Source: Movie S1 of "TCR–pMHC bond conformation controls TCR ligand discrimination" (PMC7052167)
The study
The authors use FRET microscopy on live primary mouse CD4+ T cells (5C.C7 TCR transgenic) placed on glass-supported lipid bilayers carrying peptide-MHC (pMHC, the TCR ligand), to measure distances within TCR-pMHC bonds and within the TCR-CD3ζ complex.

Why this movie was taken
It is part of the basic characterisation of the bilayer; the caption and text mention no T cells here. For this test the bilayer was labelled with 1 nM Cy3-labelled pMHC (IEk) and excited with a 532-nm laser, so that single molecules could be followed. Bright spots are Cy3-pMHC signal, shown in grey. Two panels appear to show the same field: left, the image alone; right, with magenta circles and yellow lines added, presumably detected spots and their tracks (not explained in the text). The peptide is not stated. The printed clock runs from 0.00 to 3.06 s over 154 frames, about 0.02 s per frame. Scale bar 5 µm.

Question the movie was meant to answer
Do single pMHC molecules move on the supported bilayer, and if so, how?

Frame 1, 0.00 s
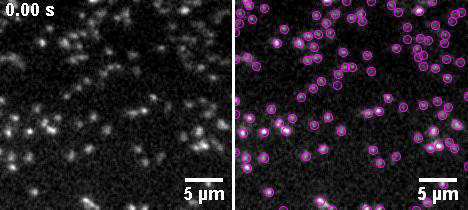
The system is an artificial stand-in for the surface of an antigen-presenting cell: a fluid lipid bilayer on glass, carrying the MHC class II molecule IEk loaded with peptide. On a real cell, a CD4+ T cell reads such pMHC through its TCR, and both partners sit in membranes where they can drift sideways, meet, bind and be gathered into clusters. In other work, well-made supported bilayers keep this mobility because a thin water layer separates the lipids from the glass, so an anchored protein moves with its lipids by thermal motion. Protein stuck to glass or to a membrane defect would stay put. This test, without T cells, asks which applies.

At this moment the pMHC is spread sparsely over the bilayer, with roughly a hundred separate Cy3 spots in a field about 30 µm across, few enough to follow individually. Each spot's width is set by optics, not by the protein. Most spots are dim and similar, as expected for single molecules; the brighter or elongated ones are probably close neighbours, small aggregates or molecules that moved during the exposure, although uneven illumination could contribute. The molecules are detected but have no tracks yet, so one frame cannot show whether they are mobile.

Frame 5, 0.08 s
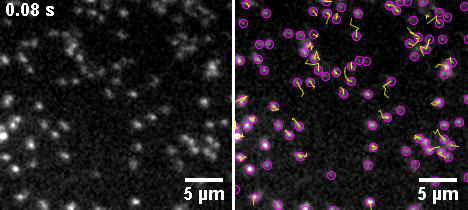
The pMHC molecules are moving sideways within the bilayer, so most of those followed here are not stuck to the glass. Within 0.08 s their tracks become short, kinked paths. Individual steps run from a few tenths of a micrometre to roughly 1 µm per 20 ms, and the longer paths end about 1–2 µm from where they began. Neighbours head in different directions and some double back, which argues against flow or stage drift and fits Brownian motion: lipid and water molecules jostle each anchored protein. Steps this size suggest diffusion of roughly a few µm²/s, a rough guess from a handful of tracks.

A few molecules have covered little ground, but so short a record cannot separate a pause from a random walk that turned back. Many spots have no track yet, perhaps because they moved too far to be linked, blinked, bleached or newly appeared. Where molecules crowd together, a few links may join different ones.

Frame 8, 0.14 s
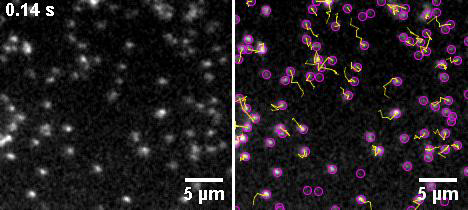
The pMHC molecules keep wandering independently in the bilayer, and the longer tracks strengthen the case for Brownian motion. Over these 0.06 s, most of those that can be followed end roughly 0.5–1.6 µm from where they were. One travels up and left while another goes a similar distance down and right, so neither bulk flow nor stage drift explains the movement. Others fold back over their own paths. A shift of about 1 µm in this time still suggests a few µm²/s, though losing the fastest molecules would bias this low.

Molecules also meet. In the left part of the field, two neighbouring spots blend into one brighter spot, then begin to separate again within about 20 ms, as expected if two molecules pass closer than the optics can resolve. Near the centre-right, two dim spots have also given way to a single brighter one. This is probably chance overlap too, but binding cannot be excluded yet, and track identities become uncertain at such encounters.

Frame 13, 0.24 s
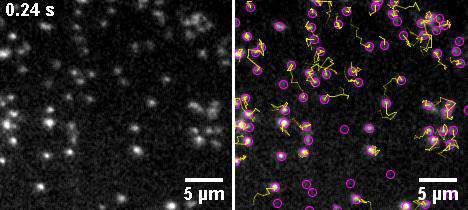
The pMHC molecules keep diffusing, but their pace now looks uneven. One in the middle of the bilayer travels about 3 µm sideways in 0.1 s and is smeared along its path during at least one exposure. A bright one reverses course and ends almost 2 µm away, while another in the lower left stays within a few tenths of a micrometre of its starting place. One random process can give such a spread, so the short runs do not prove directed motion or trapping. Still, the slower spots tend to be compact and bright. A slow molecule puts its light in one place during an exposure, but small aggregates with several lipid anchors would also be bright and slow.

In the left part of the field, a pair still resolved at 0.14 s fuses by 0.16 s and stays a single bright spot to 0.24 s. Independent molecules would usually separate sooner, so an aggregate is now plausible, though chance overlap or a mistaken identity remains possible.

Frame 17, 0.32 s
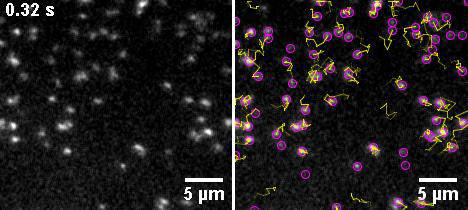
The pMHC molecules go on diffusing, and an apparent pair now comes apart. The compact bright spot in the left part of the field, probably the fused pair from earlier, is still single at 0.26 s, resolves into two dimmer spots about 1 µm apart at 0.28 s, and by 0.30 s these are roughly 2 µm apart. That weakens my suggestion of a stable aggregate: two independent molecules lingering together by chance, or a brief association, fits better. One of the pair then seems to meet another neighbour, although identities are uncertain there.

A bright spot near the bottom is present at 0.26 s and gone at 0.28 s, too far inside the field to have plausibly diffused out in 20 ms. Such an abrupt loss suggests a single Cy3 bleaching or blinking, so brightness alone does not identify an aggregate. Another bright molecule, below centre, still stays within about half a micrometre, perhaps slowed, but its position still shifts, so it is not clearly immobile.

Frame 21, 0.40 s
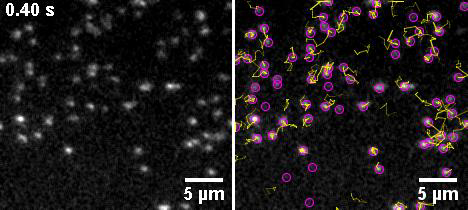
The pMHC molecules keep diffusing independently, and one of the slow, bright candidates now turns out to be at least two molecules. The spot below centre is already elongated at 0.32 s, stretches further, and resolves at 0.36 s into two dimmer spots, which are about 2.5 µm apart by 0.40 s. One stays near the starting place while the other moves off. So my earlier reading of this spot as a single, perhaps slowed molecule was probably wrong: overlap can account for its brightness, although a short-lived association is possible. In the left half, a merged pair likewise separates, ending roughly 3 µm apart.

The compact molecule farther down on the left behaves differently, staying within about 0.3 µm throughout, where most neighbours that can be followed move more. It may be a small aggregate or pMHC held by a bilayer defect. It is a minority case, and 0.08 s is too short to tell slow diffusion from true immobility.

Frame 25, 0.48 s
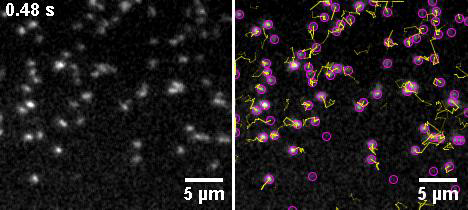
The pMHC molecules are still diffusing, and the best candidate for a trapped one proves mobile. The compact molecule in the lower left, which I suggested might be held by a defect, shifts about 1.3 µm sideways between 0.42 and 0.48 s. Its earlier stillness was therefore not lasting immobility; slow diffusion or a brief pause fits better, and a mobile small aggregate remains possible.

Encounters stay loose. Right of centre, a bright elongated patch spreads at 0.44 s into an irregular group of spots, then draws together again by 0.48 s, as expected if several molecules pass within optical resolution, though weak association could do the same. On the left, one bright spot blurs at 0.44 s, and by 0.46 s its track apparently passes to a dim neighbour while a bright spot nearby has no track, probably a linking error.

Another molecule appears well inside the lower left at 0.42 s and persists, moving about 1 µm in the last 20 ms. A blinking Cy3 recovering, or a fast molecule slowing, could explain that.

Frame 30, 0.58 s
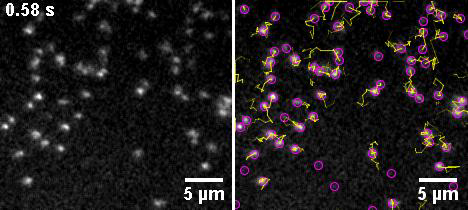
The pMHC molecules keep diffusing, and more of the bright spots prove to be passing groups. The bright spot in the upper left opens at 0.52 s into a short chain of dimmer spots, then a compact bright spot is back near the same place by 0.56 s. Right of centre, the loose group contracts into one bright spot at 0.50 s but is two dim ones by 0.52 s. Separation within 20 ms fits chance overlap, although re-forming in one place leaves brief association, or a replacement by new neighbours, possible.

The compact molecule in the lower left, which moved about 1.3 µm before, now stays within about 0.4 µm for 0.1 s. Its mobility may therefore be intermittent, perhaps through transient contact with a bilayer defect, though slow diffusion with an occasional large step is not excluded.

Below centre, two neighbours approach to about 1 µm, then only one spot, no brighter, remains at 0.58 s. Bleaching or blinking of one Cy3 fits better than binding.

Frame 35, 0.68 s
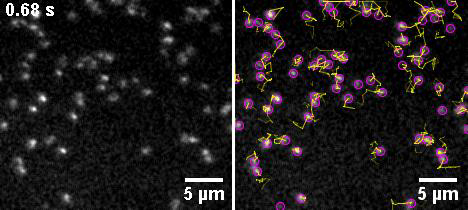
The pMHC molecules keep diffusing, and their encounters keep dissolving, which fits independent movement. The bright spot near the centre opens at 0.60 s into a pair that is about 2 µm apart by 0.62 s and farther by 0.66 s. In the lower left, two neighbours approach, blur into one brighter spot at 0.64 s, and are about 2 µm apart by 0.68 s. Lasting binding would not look like this, though a brief association could.

Pace still varies. One molecule near the bottom drifts about 2.4 µm sideways in 0.1 s, while a compact one in the lower left, apparently the one followed before, stays within about half a micrometre. Another, at lower right, barely moves until 0.66 s, then apparently shifts almost 1 µm in 20 ms toward a neighbour. Such pauses may reflect brief bilayer contacts, but random steps or a swapped identity remain possible.

A molecule about 2 µm inside the lower edge dims by 0.66 s and is gone at 0.68 s, probably through Cy3 bleaching or blinking, though a fast exit is possible.

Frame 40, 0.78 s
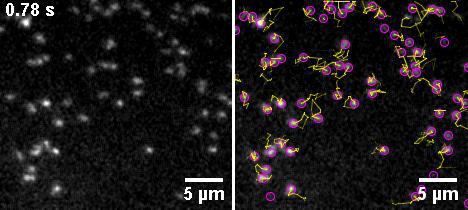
The pMHC molecules keep diffusing, and some now seem to fall silent while close to a neighbour. At lower right, one close pair draws into a bright spot at 0.70 s and an adjacent pair is still elongated, yet by 0.72 s each has become a single dimmer spot, and both stay single to 0.78 s. Binding should have kept the combined brightness, so bleaching or blinking of one Cy3 in each pair fits better, although a fast departure is possible.

Other encounters dissolve as before. Left of centre, two overlapping molecules are more than 2 µm apart within 20 ms and about 3 µm apart by 0.78 s. In the lower left, a pair blends at 0.72 s and separates at 0.74 s.

The compact lower-left molecule moves little at first, then drifts almost 1 µm in total, mostly in the last 40 ms and in small steps. This favours slow diffusion over firm trapping. An isolated molecule at lower right of centre stays within about 0.5 µm, perhaps similarly slow.

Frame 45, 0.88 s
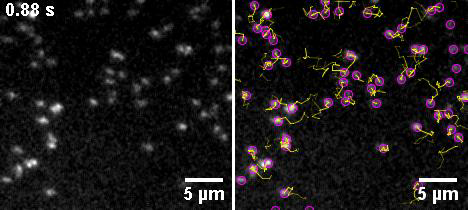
The pMHC molecules keep diffusing, and encounters now range from passing to lingering. Left of centre, two molecules converge and become one brighter spot by 0.86 s, still bright and stretched at 0.88 s. The added light fits overlap of two Cy3 labels, and 20 ms is too brief to indicate binding. Just below, another pair blurs together at 0.84 s, then shows two parts again, first side by side and by 0.88 s one above the other. Their changing orientation argues against a rigid dimer, but slow diffusion or loose association could keep them close. In the lower left, one pair parts by 0.84 s, and one member then apparently overlaps a different neighbour, as chance meetings would allow.

Pace remains uneven. One molecule on the right moves about 2 µm, while the isolated one right of centre stays within about 0.6 µm. The compact lower-left molecule, if identified correctly, drifts almost 1 µm, again favouring slow mobility over firm trapping.

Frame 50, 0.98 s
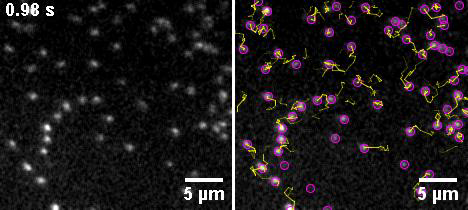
The pMHC molecules keep diffusing independently, and the pairs that looked sticky now fit chance encounters better. Left of centre, the bright overlap resolves by 0.92 s into two dimmer molecules that continue apart. The pair just below lingers but is separately visible, about 1.5 µm apart at 0.98 s, much too far for direct binding, so slow divergence is the simpler reading. At upper right, another pair blends at 0.90 s and ends almost 3 µm apart. Near the centre, two molecules blur together at 0.96 s and leave one dim spot 20 ms later, probably through Cy3 bleaching or blinking, though a fast exit is possible.

The isolated molecule right of centre, which I thought perhaps slowed, now travels about 2.5 µm in uneven steps, so its earlier stillness was not lasting trapping. Its heading stays similar, but five steps cannot establish directed motion, and neighbours move otherwise. The arc of spots formed on the left is probably chance alignment; a bilayer boundary is possible, but dim molecules do appear in the sparse area beside it.

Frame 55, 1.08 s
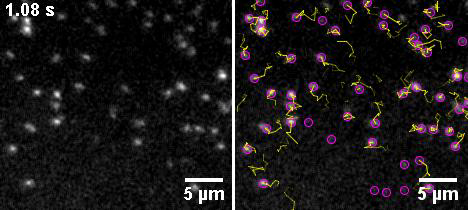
The pMHC molecules keep diffusing independently, and the arc on the left proves to be a chance alignment: it breaks up within 0.1 s as its members move in different directions. My suggested bilayer boundary is therefore less likely. Two of its bright members blur together at 1.00 s, form one stretched bright spot at 1.02 s, then part, ending about 3.5 µm from each other, so any association was brief. As they part, a long straight link joins one to a dim detection about 2 µm away, probably a tracking error.

In the lower left, the slow, compact molecule of the earlier notes, last seen at 1.00 s at the foot of the arc, is gone at 1.02 s. A bright neighbour nearly still from 1.00 to 1.04 s is gone at 1.06 s. Bleaching or blinking of Cy3 most likely explains both.

A dim spot at lower right is truly stationary: it holds its position to within about 0.05 µm, no more than the measuring error, while its neighbours wander. It may be a pMHC stuck at a bilayer defect, or a fluorescent contaminant. It has only about half the light of other spots in that region, which gives no support for an aggregate.

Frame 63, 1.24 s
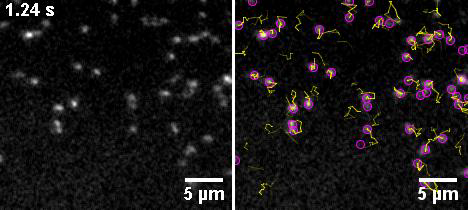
The pMHC molecules keep diffusing, and Cy3 losses are now prominent. The compact molecule now in the lower left is not the slow one followed earlier; it was first seen separately at 0.92 s. It moves about 1.5 µm with steps ordinary for this bilayer, is still bright at 1.20 s, half as bright at 1.22 s and gone at 1.24 s. One Cy3 bleaching or blinking partway through an exposure would look like this, without needing several dyes lost in turn. The stationary dim spot at lower right also disappears, by 1.12 s, without having moved, so it either lost its dye or left the surface. Left of centre, a molecule present at 1.22 s has no plausible successor 20 ms later, fitting bleaching or blinking. Higher up, one disappears by 1.14 s while another emerges about 5 µm away and persists, perhaps after a blink.

Encounters vary. A bright spot left of centre opens at 1.24 s into two parts about 0.9 µm apart, as overlapping molecules would. Near the right edge, another spot stretches into two parts at 1.14–1.16 s, then is compact again at 1.18 s, shifting less than 1 µm overall. Slow, loosely associated molecules could do this, but so could a repeated chance overlap.

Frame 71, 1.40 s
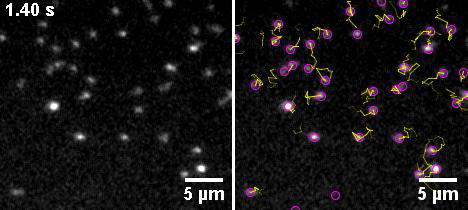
The pMHC molecules keep diffusing, and Cy3-labelled spots continue to appear inside the field as well as vanish. The compact lower-left molecule was gone at 1.24 s; at 1.32 s a spot appears about 1.2 µm from where it was lost, then drifts less than 1 µm through 1.40 s. It is dimmer, with a peak not much more than half that of the lost one, so a different molecule arriving or recovering is at least as likely as a blink of the same Cy3. Another emerges in the sparse area left of centre by 1.30 s and persists, while one near the bottom appears at 1.32 s and is gone by 1.40 s.

Left of centre, two bright neighbours blur together at 1.30 s, separate to nearly 2 µm by 1.34 s, then coincide as one intense spot at 1.40 s. Their parting argues against a stable bond; repeated encounters fit slow diffusion nearby, with weak association still possible. At lower right, a loose group gives way to a bright spot by 1.34 s that moves less than 1 µm over 0.06 s, perhaps a slow aggregate or lingering overlap.

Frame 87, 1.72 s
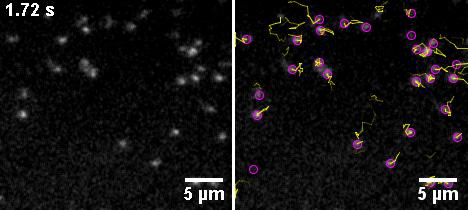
The pMHC molecules keep diffusing, and both bright candidates for aggregates fail to persist. The intense spot left of centre resolves by 1.46 s into two molecules about 2 µm apart, so overlap explains it better than stable binding. The lower-right one is also gone by then, though the scale bar hides possible exits. Right of centre, two neighbours stay roughly 1–2 µm apart from 1.46 to 1.72 s while their orientation turns, too distant for direct binding.

The lower-left molecule drifts about 2 µm to the field's edge by 1.56 s, so it was not firmly trapped.

Detected molecules fall from nearly 40 to under 30, leaving the middle sparse. The uppermost part of the bilayer still shows about half its initial density, whereas the middle and lower parts, where spots have been brighter, are down to roughly a quarter to two-fifths. That pattern fits stronger excitation bleaching Cy3 faster there, although chance density fluctuations could add to it. Two spots emerge below centre by 1.62 s; one is gone by 1.66 s while the other persists and moves, as blinking and recovery could produce.

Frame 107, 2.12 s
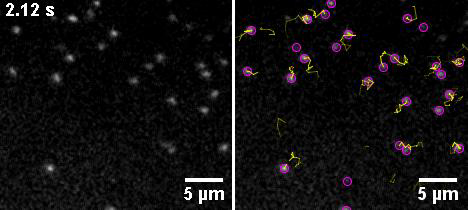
The pMHC molecules are still mobile in the bilayer, and the middle, sparse at 1.72 s, is lit again. Two molecules detected there by 1.86 s apparently persist to 2.12 s. Each moves about 1–2 µm overall but has slow spells, one staying within roughly 0.7 µm for about 0.1 s. They show that the middle is not closed to pMHC; Cy3 recovering from a blink or molecules arriving could explain their appearance. Random walks can linger in this way too.

Losses continue. One lower-left molecule dims at 1.98 s and is gone at 2.00 s. Another near the bottom wanders about 2.5 µm, then vanishes by 1.98 s. Both were far enough inside to make bleaching or blinking likelier than exit. The total nevertheless falls only slightly, although some faint detections are probably noise.

The crowd on the right mostly disperses, and at lower right one bright spot gives way to two dimmer ones about 1 µm apart, as passing overlap predicts.

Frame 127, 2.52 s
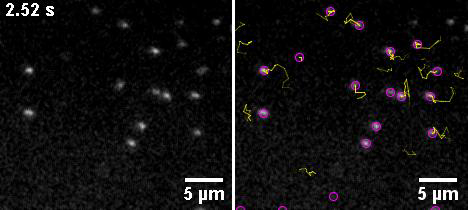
The pMHC molecules remain mobile while the visible population thins: detections fall from about 27 to about 19, though faint ones are unreliable. In the lower left, one molecule drifts about 3.5 µm by 2.46 s, while a compact neighbour, detected by 2.32 s, stays within about 1.5 µm. Both are gone by 2.52 s. The first lay well inside the field, so Cy3 bleaching or blinking is likely; the second might have left quickly.

Motion remains uncoordinated. A molecule on the left covers about 5 µm in 0.34 s, while one right of centre, probably a survivor of the pair that relit the middle, repeatedly doubles back.

Below centre, a broad bright spot appears by 2.32 s, moves roughly 1.6 µm to one side by 2.40 s and back by 2.46 s, smearing in several exposures. At 2.52 s there are two molecules about 2.6 µm apart, each about as bright as the earlier single spot. A second molecule arriving or recovering from a blink therefore fits better than an overlap coming apart. At upper right, two neighbours stay about 1 µm apart for 0.2 s, too far for direct binding; only one remains by 2.38 s, no brighter, so merging is unlikely.

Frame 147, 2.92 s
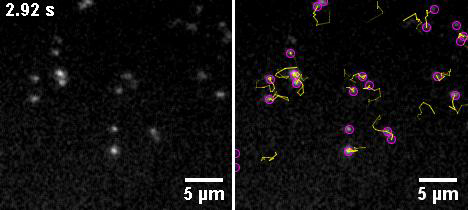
Most pMHC molecules keep diffusing independently, but two spots now stay fixed. On the left, one holds its position to within about 0.05 µm from 2.70 s on; a dim molecule was moving nearby just before, so capture from the bilayer is possible. Below centre, another lights up in place at 2.78 s and stays equally fixed to 2.92 s. Both have ordinary brightness and look sharper than moving neighbours, which smear during each exposure. Single pMHC stuck at a bilayer defect or on the glass fits better than an aggregate, though contaminants are possible.

The thinning stalls, with detections going from 19 to about 23, so arriving unbleached pMHC and recovering Cy3 probably offset the losses. On the left, where three spots were detected, about seven crowd within 5 µm by 2.78 s. Apart from the fixed one they head different ways, and two overlap brightly at 2.92 s, so this looks like a chance gathering. Near the centre, a bright spot gives way by 2.86 s to two molecules about 2 µm apart, again fitting overlap.

In the lower left, a compact spot lit by 2.68 s stays within about 0.8 µm to 2.80 s, moves almost 2 µm, then is gone by 2.92 s, probably through bleaching or blinking. A bright molecule below centre wanders within about 2.5 µm for 0.4 s, unremarkable here.

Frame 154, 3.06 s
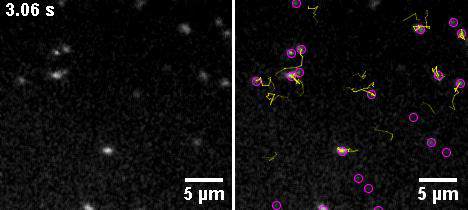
The pMHC molecules are still diffusing independently as the recording ends, apart from the fixed spot on the left, which has now kept its place for at least 0.36 s. The fixed one below centre is gone at 2.94 s without having moved off, as loss of Cy3 or release from the surface would give.

The bright pair on the left was at least three molecules: one leaves at 2.94 s, is about 3 µm away by 3.00 s and passes within about 1.3 µm of the fixed spot, while the remaining bright spot wanders within about 1.5 µm and stretches into two parts by 3.06 s. Nearby, two dim molecules approach to about 1.3 µm, then part to over 3 µm by 3.02 s. Near the centre, two molecules come together at 3.00 s and leave one spot, no brighter, that then fades; loss of Cy3 fits better than binding. A bright spot appears at the lower edge at 3.06 s, probably an unbleached molecule arriving. The bright molecule below centre still lingers within about 1.6 µm, but it moves.

Over the whole recording, the mean squared displacement grows linearly with time from 0.02 to 0.16 s, as Brownian motion predicts, at about 4–5 µm²/s. Stationary spots are under 1% of detections, so nearly all visible pMHC is mobile.

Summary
The system is a glass-supported lipid bilayer carrying sparse Cy3-labelled pMHC, a stand-in for the surface of an antigen-presenting cell. At 0.00 s about a hundred spots are detected. By 0.08 s their tracks are short and kinked, with neighbours heading different ways, as expected when lipids and water jostle each anchored protein. Through 3.06 s nearly all pMHC that can be followed wander independently, at about 4–5 µm²/s.

Bright spots repeatedly resolve into separate molecules (0.28, 0.36, 0.92 and 1.46 s), so most apparent clusters fit chance overlap, although brief association is possible. One compact lower-left molecule, followed until 1.00 s, is clearly slower than the rest but not trapped. Three spots are truly stationary: a dim one at lower right (0.96–1.10 s), one below centre (2.78–2.92 s) and one on the left from 2.70 s to the end.

Detections fall to about 55 at 0.88 s, under 40 at 1.40 s and about 20 at the end. Spots are brighter in the lower half, and density drops more there, as expected if stronger excitation bleaches Cy3 faster. Arrivals and blinking partly offset the losses.

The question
Yes: single pMHC molecules move sideways on the bilayer. Their motion is Brownian within what the movie can resolve. Mean squared displacement grows in proportion to time, from about 0.3 µm² at 0.02 s to 2.7 µm² at 0.16 s. An estimate that needs no track linking gives a similar rate. Molecules show no coordinated motion, which argues against flow or stage drift. The spread of distances covered in 0.2 s is close to that of simulated molecules sharing one diffusion coefficient, so most of the uneven pace in the notes needs no special cause. Stationary spots make up under 1% of detections.

Limits remain: crowding confuses identities early on, and the fastest steps are blurred within an exposure. The paper's FRAP movie agrees that the bilayer is fluid, because the bleached area returns to the level of its surroundings. Without T cells, the movie says nothing about TCR binding.

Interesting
First, the speed is high. Other groups report about 0.44 µm²/s for pMHC on supported bilayers (PMC3701909) and about 0.7 µm²/s for a bilayer-anchored sensor carrying a TCR ligand (PMC12354883). The FRAP movie, if its clock is in minutes, suggests 0.8–0.9 µm²/s, though its label is not stated to me. Lipid composition, anchoring or protein density could differ, or a printed clock or scale could be off. The measurement is firm but its cause is not. Tracking and FRAP of the same labelled protein in one bilayer would test it.

Second, a few molecules are both slow and bright. The compact lower-left one moves at about 1.2 µm²/s and carries about 1.4 times the typical light of its region; a similar one at upper left carries about twice. Small aggregates with several lipid anchors could do this, which would matter because multivalent pMHC may engage TCRs differently. Confidence is low to moderate. Counting bleaching steps, or looking for co-diffusion of pMHC labelled in two colours, would test it.

Third, the stationary spots are brief, and two vanish without moving off. Short sticking at bilayer defects or on glass is likely, with contaminants possible. In experiments with T cells such spots, and Cy3 bleaching, could be mistaken for TCR-bound pMHC and its unbinding. Varying laser power and frame interval, and a bilayer without Cy3-pMHC, would separate these.

